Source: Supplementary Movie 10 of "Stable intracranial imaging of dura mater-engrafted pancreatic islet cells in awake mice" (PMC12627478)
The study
The authors transplant isolated mouse pancreatic islets onto the dura mater, the outermost meningeal layer of the brain, under a glass cranial window. They then image the grafts by confocal microscopy in awake, head-fixed mice that can move their bodies and limbs in an air-cushioned floating cage.

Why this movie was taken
It is the glucose-stimulated half of a pair from the same animal, filmed under identical imaging conditions on separate days, three days apart; Supplementary Movie 9 is the recording without glucose. Donor islets come from Ins1Cre:GCaMP3 mice, so only the insulin-producing β-cells express the calcium sensor GCaMP3 (green, brighter when cytosolic calcium rises). The recipient is a female C57BL/6J mouse. Glucose (2 g/kg body weight) was injected under the skin at the start of recording. Single panel, single confocal plane, 1 frame per second for about 60 min, displayed at 20x real time after an opening text card. The clock shows min:s; scale bar 50 µm.

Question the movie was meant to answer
What does β-cell calcium activity look like over the hour after a glucose injection, in individual cells and across the islet?

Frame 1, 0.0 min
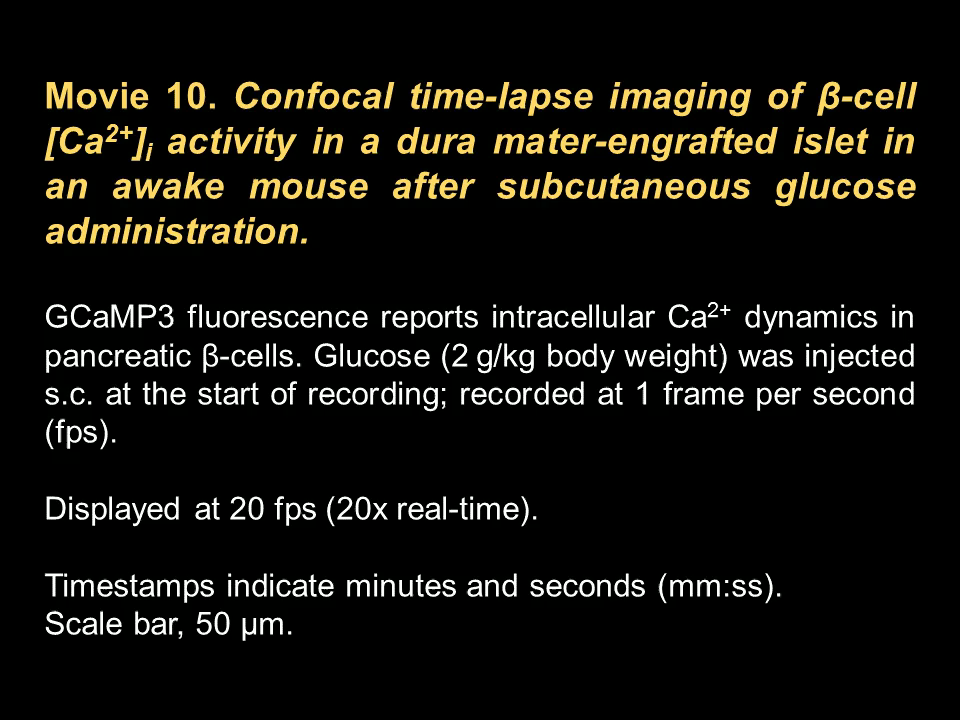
The system is a mouse pancreatic islet living on the dura mater, where its β-cells sense the recipient's blood glucose. In β-cells generally, glucose enters through GLUT2 and is phosphorylated by glucokinase; its metabolism raises ATP/ADP and closes KATP channels. The membrane then depolarises, voltage-gated calcium channels open, and the calcium that enters triggers insulin granule exocytosis. Gap junctions of connexin 36 electrically couple neighbouring β-cells, so in isolated islets calcium often rises in pulses or waves shared across many cells. Only β-cells carry GCaMP3 here, so α-cells, δ-cells, vessels and host dura should be dark, and a brighter β-cell means higher cytosolic calcium.

The subcutaneous glucose must be absorbed and reach the graft through its blood supply, so any response should probably build over minutes rather than seconds. The experiment asks whether that load recruits individual β-cells, how their activity is timed, and whether they act together. Because the mouse is awake, anaesthesia is not altering glucose handling, although arousal and autonomic signals could still shape the response.

The islet's present state is unknown: this frame is the opening text card, which confirms the dose and injection at recording start but shows no cells, so baseline calcium cannot yet be judged.

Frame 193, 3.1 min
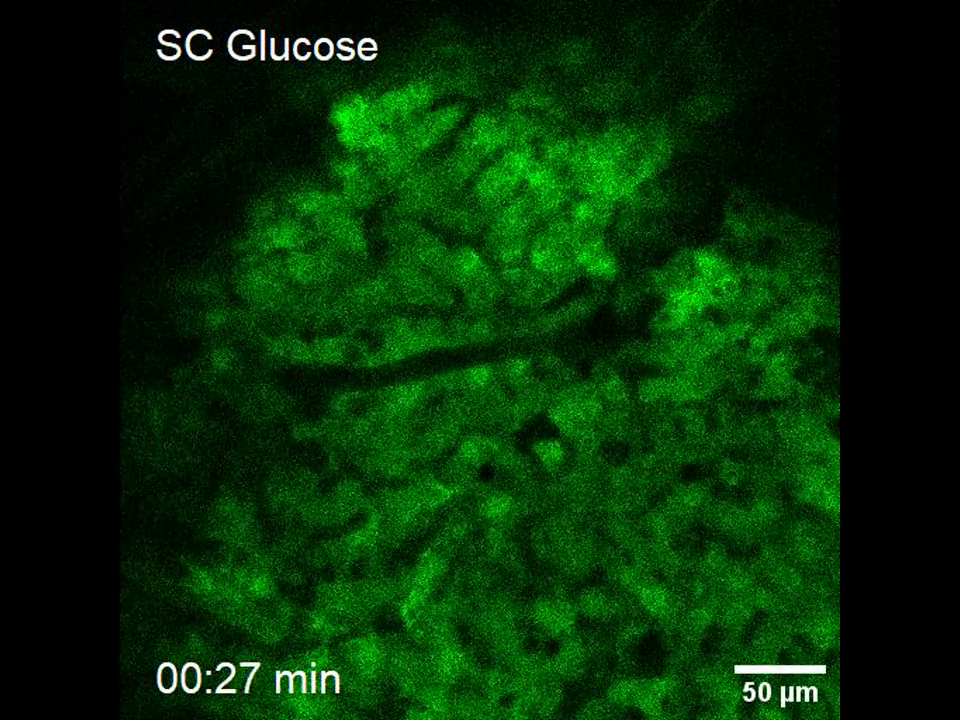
At 27 s after recording began, by the movie's own clock, the β-cells are probably still close to their pre-glucose state, because little of the subcutaneous dose should have been absorbed. This first view therefore precedes any likely glucose effect, although the cells could already be cycling, so it need not show resting calcium. GCaMP3-expressing β-cells fill most of the plane as a dense graft, which shows that they persist on the dura and still express the sensor.

Unlabelled channels run between them. The longest extends nearly 200 µm and is about 10 µm wide, so it is probably a blood vessel, the kind of route by which glucose would arrive and insulin leave, though no vascular label or flow confirms this. Smaller dark spots could be capillaries in cross-section, non-β endocrine cells or sensor-poor nuclei.

Some β-cell clusters near the graft margin are brighter. They may have higher resting calcium, but sensor expression and depth could give the same pattern. One time point cannot separate these, nor show whether cells are firing or coordinated.

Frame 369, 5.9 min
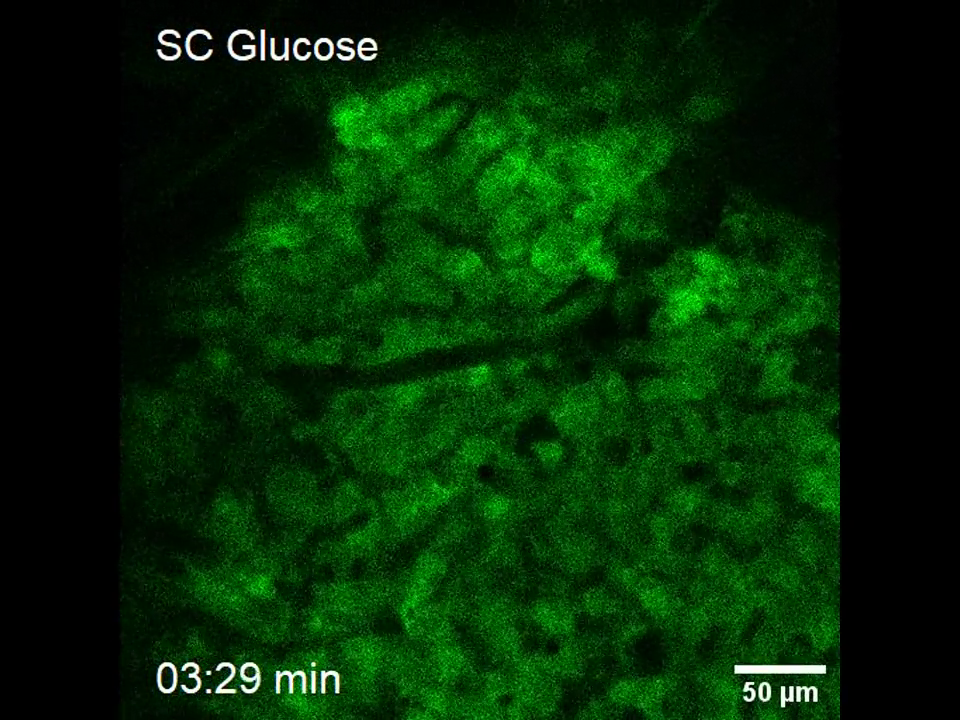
The β-cells pass together through a calcium trough and into a new active phase, so this graft is pulsing as a coupled network. GCaMP3 is still high at 1:02, has dropped across the plane by 1:30, stays low through 2:26, then climbs again. By 2:54 β-cells between the long channel and the graft margin have largely recovered, while those on the channel's other side follow about 10 s later and the far-edge cluster about 30 s later; by 3:29 nearly all are high. The channels stay sharp and in place, and the recovery is staggered, so focus or illumination drift is an unlikely cause.

Repolarisation probably closed calcium channels across the network, and the regional lag would fit a wave spreading through connexin 36 junctions. The minute-scale timing resembles the slow, metabolically driven KATP oscillations of isolated islets.

The 27 s view therefore fell within an active phase, and pulsing this early probably precedes the glucose load. Margin clusters still stand out in the trough, so their brightness is probably partly sensor expression or depth.

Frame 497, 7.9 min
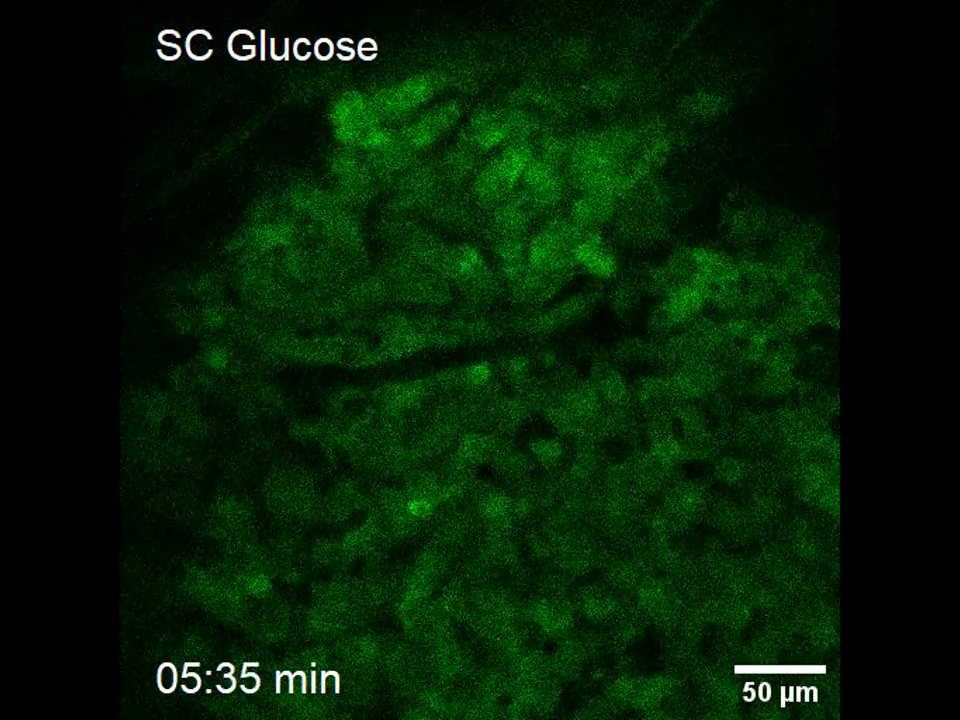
The β-cell network completes another calcium pulse and starts the next, so the graft is oscillating regularly, with a cycle of roughly two and a half to three minutes. GCaMP3 peaks near 3:50, falls across most of the plane by 4:11, stays low from 4:32 to 5:14 and is rising again at 5:35.

β-cells between the long channel and the graft margin lead both phases. At 4:11 they have already dropped while cells deep across the channel, toward the far edge of the plane, are still high, and at 5:35 they recover first, as they did in the previous cycle. A repeated order suggests that this region paces the network, perhaps through higher excitability or metabolism, with connexin 36 passing on the change. Separate islets drifting out of phase could look similar.

One β-cell across the channel brightens at 5:14 while its neighbours stay quiet, so coupling does not fully suppress individual firing. The pauses have not clearly shortened, so no glucose effect is evident yet.

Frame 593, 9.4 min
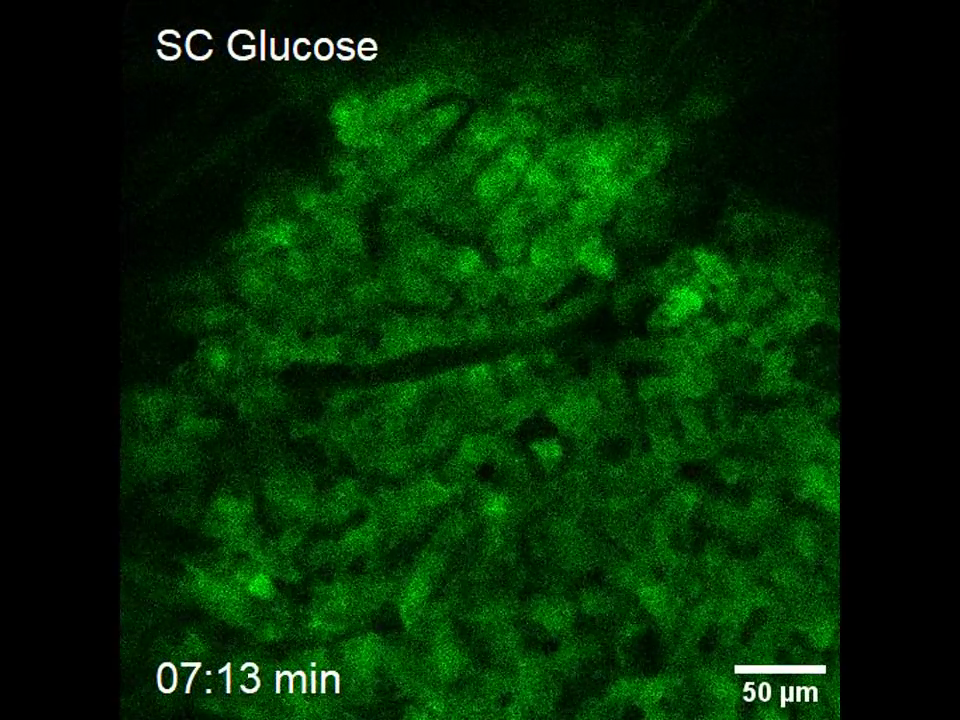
The β-cell network enters its third active phase and holds it, with GCaMP3 climbing from 5:35, near its maximum by 6:24 and still high at 7:13, only slightly below that peak. The previous active phase lasted about 70 s; this one has already lasted more than 95 s. A longer active phase is what more glucose should produce, because extra ATP keeps KATP channels shut longer. Glucose is probably arriving now: in another graft of this study, a fluorescent glucose analogue given under the skin was detectable within about a minute and half-way to its final level within four to seven minutes. One cycle still cannot rule out natural variation.

Most β-cells across the channel follow those near the margin by only about 5 s, which fits electrical spread through connexin 36. The cluster toward the far edge takes about 17 s, slower than the roughly 100 µm/s reported for waves in isolated islets (PMC3855743), so it may be weakly coupled or a separate islet with an offset rhythm.

The β-cell that flared alone across the channel stays bright and stops standing out as its neighbours join, so it fires early but with the network. A second, smaller cell deeper across the channel, lit from 5:07, goes quiet by 5:42 just as the network rises, so coupling does not bind every cell to the common rhythm.

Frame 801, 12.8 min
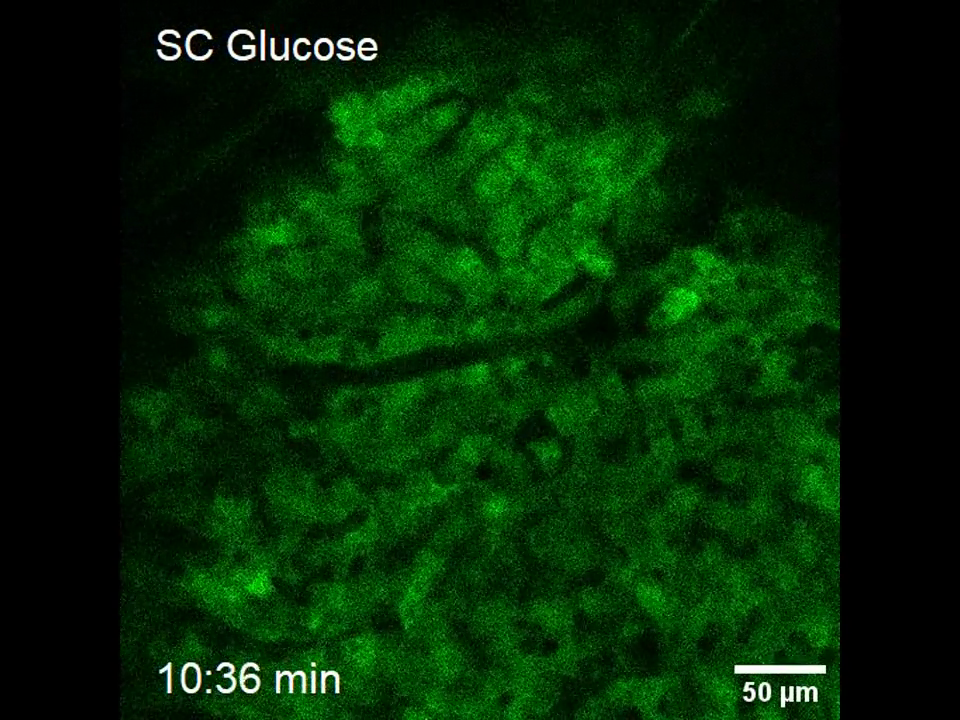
The β-cell network ends its third active phase, makes a false start confined to one side, and then enters a fourth. GCaMP3 falls at about 7:22 and is low by 7:48 and 8:16. The outer margin lights up between 8:37 and 8:51 while cells next to the channel and most of those across it stay quiet; by 9:05 the outer-corner cluster has dropped back almost to rest. From about 9:10 both sides rise together, β-cells across the channel marginally first, and calcium peaks near 10:01 and remains high at 10:36. The tissue stays sharp and in place, so the false start was probably a local depolarisation that failed to recruit enough coupled cells through connexin 36.

Full rises are now about 3 min 40 s apart, against about 2 min 45 s before. The previous active phase lasted about 105 s and this one has already lasted more than 80 s, but the rest, nearly two minutes including the false start, was longer too. Longer active phases favour a glucose effect on KATP channels, although a longer rest does not.

A patch at the margin's other end fires with the false start and stays on into the main burst, so it is only loosely tied to the rest. Another small group, near the channel's end, is bright at 8:02–8:30 and gone by 8:51; it is probably weakly coupled, though slight tissue movement into the plane could mimic this.

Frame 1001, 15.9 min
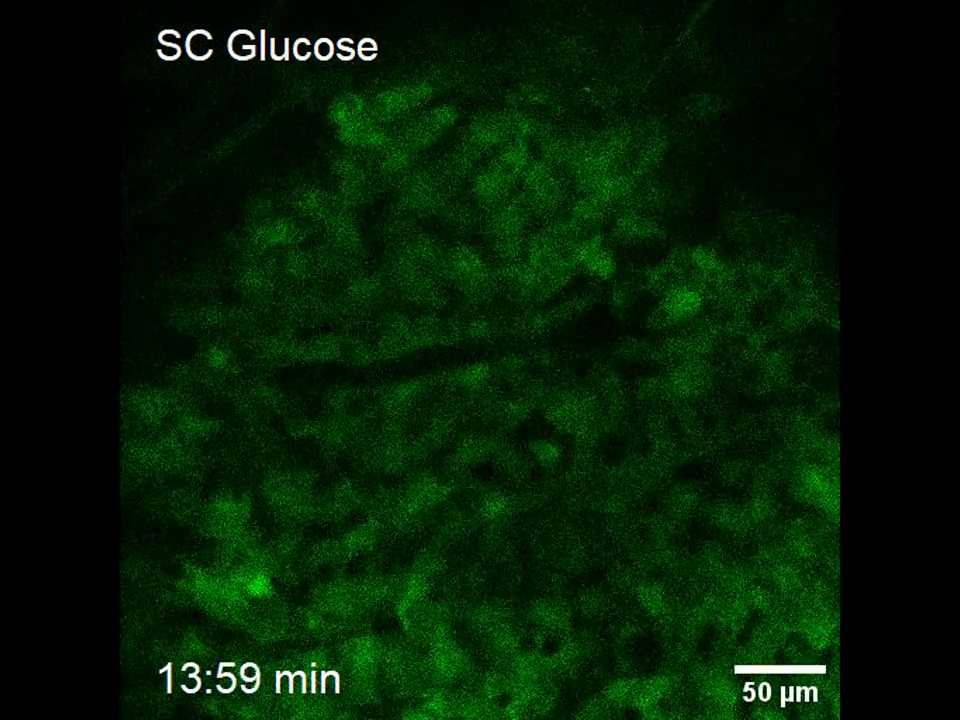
The β-cell network ends its fourth active phase, rests and completes most of a fifth. GCaMP3 is high at 10:36, drops across the plane by 11:11, is lowest at 11:46, climbs through 12:21 and is high from 12:49 to 13:24 before falling again by 13:59. The last two falls are about 3 min apart, against roughly 3 min 35 s before, so the cycle has not kept lengthening. The active phase, about 95 s, nonetheless remains longer than the first complete one of about 70 s.

By now glucose is probably rising in the blood, yet the β-cells still repolarise between bursts instead of holding the continuous plateau that isolated islets can show at high glucose. KATP channels probably still reopen each cycle while pumps clear cytosolic calcium.

The two sides of the channel reach half their rise within seconds of each other, so the margin's lead is not fixed. β-cells near the far edge lag at both transitions: one cluster is still dim at 12:21 and still bright at 13:59, about 20 s behind, again fitting weak coupling or a separate islet. One β-cell across the channel fires alone from about 12:00, before the burst, in the same place as the cell that flared early at 5:14.

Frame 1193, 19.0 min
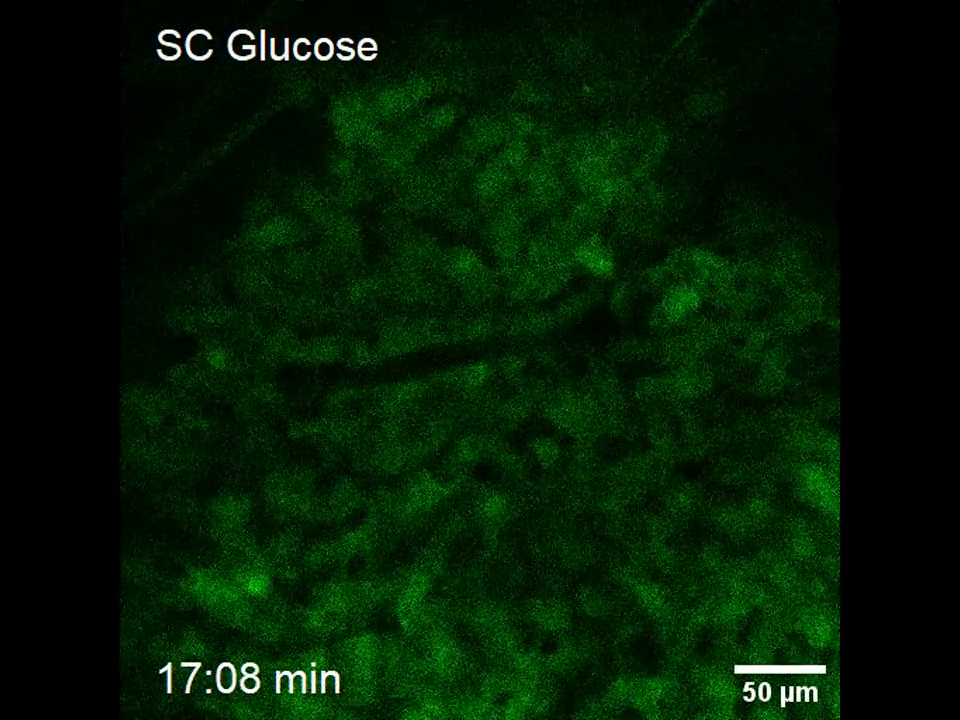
The β-cell network completes another rest and burst, and by 17:08 has dropped again, so 17 minutes after injection it is still pulsing rather than holding calcium high. GCaMP3 is low from 14:27 to 15:02, high by 15:37, near its peak at 16:05 and still strong at 16:40. Both transitions take roughly half a minute, as expected if regenerative calcium-channel firing switches on and off across coupled cells, while a slower metabolic rhythm probably sets the interval through KATP channels. Falls are about three minutes apart, and this active phase lasted about 100 s, again longer than the first complete one.

β-cells near the margin already brighten slightly at 15:02, about 5 s before most of those across the channel, and far-edge clusters remain brighter at 17:08, so the lag persists. The β-cell cluster beyond the channel's end switches on with the rest but reaches its highest level late, at 16:05–16:40.

The outer-corner cluster behaves differently: at 16:12–16:19 it falls most of the way to rest while the inner margin and the far side stay active, then recovers by 16:26. Without matching tissue displacement, this is probably a local repolarisation, so even the usually early region can briefly leave the shared plateau.

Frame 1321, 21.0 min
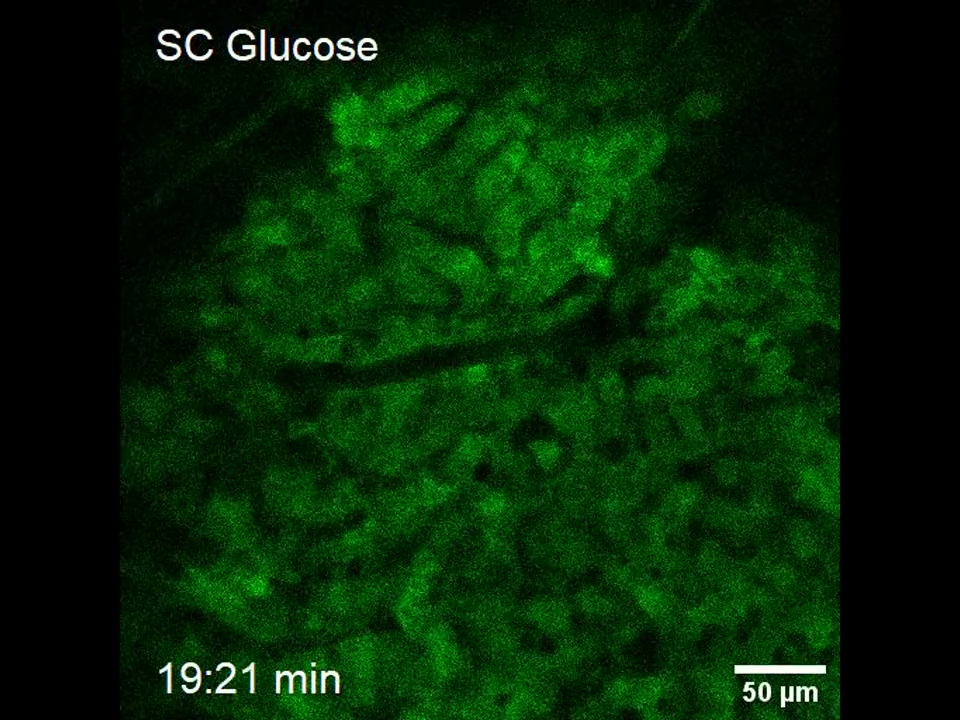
The β-cell network goes through another full rest and fires its next burst, so the roughly three-minute rhythm still holds 19 minutes after the injection. GCaMP3 falls across the graft around 17:00 and is low from 17:29 to 18:11. β-cells between the channel and the margin then switch on, are clearly active by 18:32 and reach a high level by 19:00. Fall and rise each take roughly half a minute, so neither is a single abrupt step: repolarisation and pumps probably clear calcium about as fast as KATP closure recruits coupled cells to the threshold for calcium-channel opening.

Across the channel, β-cells are only beginning to brighten at 18:32, about 13 s behind, with the far-edge cluster about 25 s behind; they catch up by 19:00–19:21. The cluster at the margin's outer corner is among the first to recover. It stays somewhat brighter than its neighbours in the trough and rises by only a slightly larger factor, about 2.4-fold against 2.2-fold, so its brightness is probably mostly sensor expression or depth, with a small extra response. A small group at the channel's end also stays conspicuous through the rest and brightens less, about 1.7-fold, suggesting high sensor expression or persistently raised calcium.

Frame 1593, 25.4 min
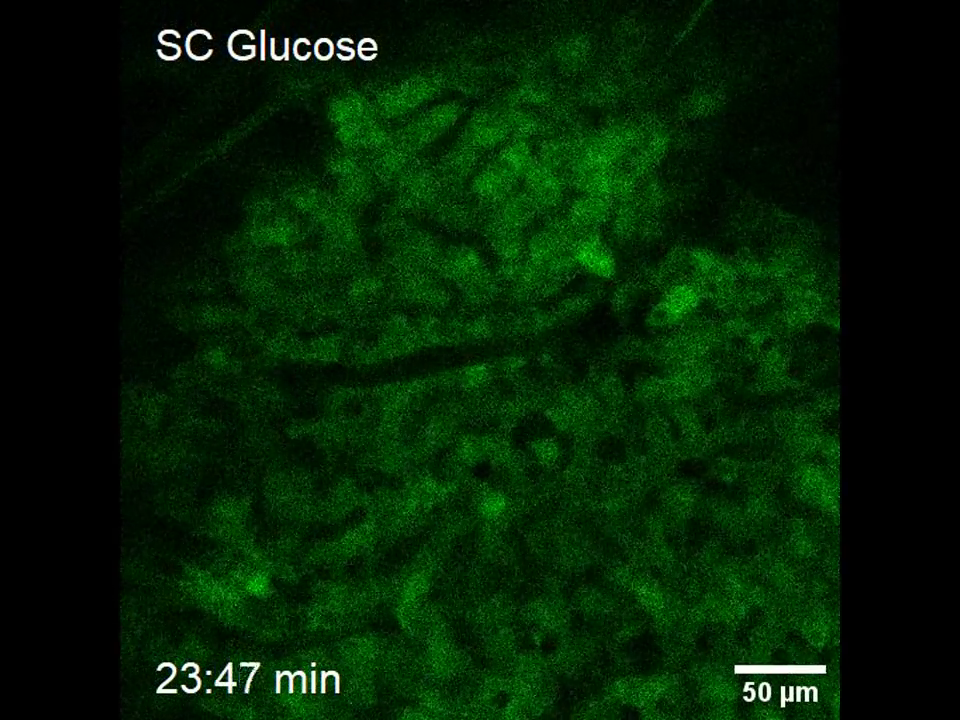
The β-cell network rests and fires once more, and its cycle may have stretched slightly: this burst starts about 3 min 30 s after the last, against about 3 min 15 s before. GCaMP3 is already low at 20:38, lowest near 21:27, then rises between 21:48 and 22:16 and peaks between 22:37 and 22:58. Calcium then sags gradually, yet most β-cells remain well above rest at 23:47, so this active phase has lasted more than 100 s, close to the last one. More glucose could prolong it by keeping KATP channels shut, but cycles lengthened earlier and then shortened again, so this is weak evidence.

This time β-cells across the channel start a few seconds before the main margin group, and both sides are up by 22:16. The margin's lead is therefore a tendency, and no single region has to ignite the network. A few cells across and beyond the channel stay strong while the margin side fades, suggesting uneven coupling. The bright group at the channel's end stays visible through the trough but brightens with the burst, so it probably combines high sensor signal with shared firing.

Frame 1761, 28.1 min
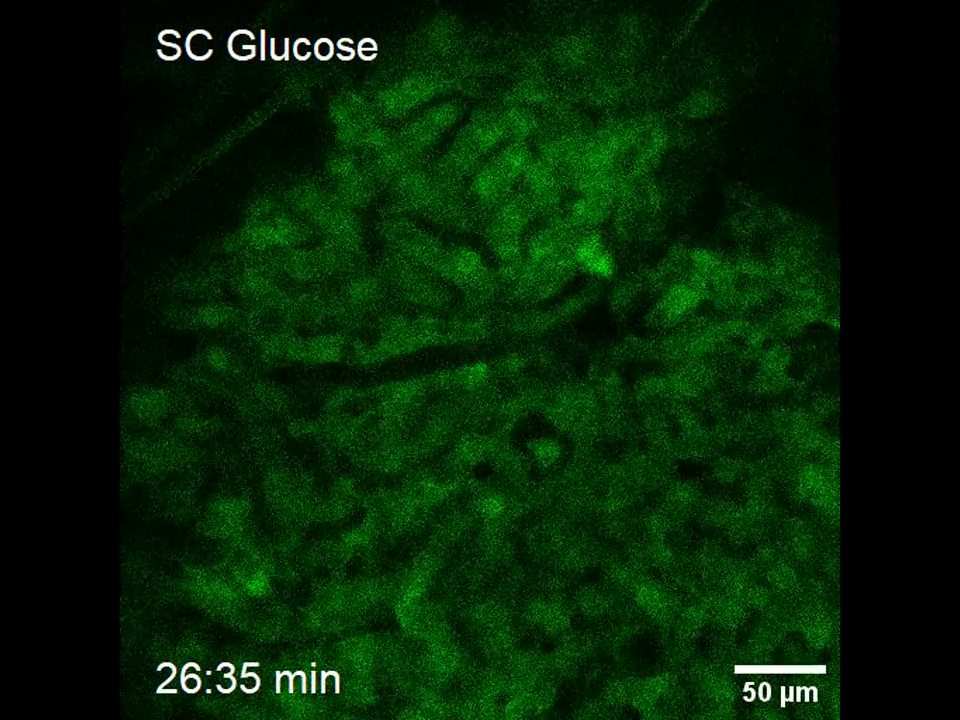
The β-cell network ends its long active phase, rests and fires again, so 26 minutes after injection it still repolarises between bursts. GCaMP3 is well above rest at 23:47, largely down by 24:15 and lowest at 24:43. It then climbs from 25:11, peaks around 26:07 and sags only slightly by 26:35. Bursts now start about 3 min 15 s apart, slightly less than the last interval, so the cycle is not growing steadily.

β-cells between the channel and the margin are already rising at 25:11. Most of those across it follow within about 5 s and are well up by 25:25; the far-edge cluster takes about 16 s. The margin-side lead has returned, but it is small enough to be spread through ordinary connexin 36 coupling, while the far edge again appears less tightly tied.

One β-cell across the channel lights up from 24:57 and is bright at 25:11 among quiet neighbours. It lies where a lone cell flared before two earlier bursts, at 5:14 and 12:00, so it is probably a more excitable cell that reaches threshold early, though nothing shows that it recruits the others.

Around 26:35 the outer-corner cluster dips below its plateau while other β-cells stay high, another sign that it can briefly repolarise by itself.

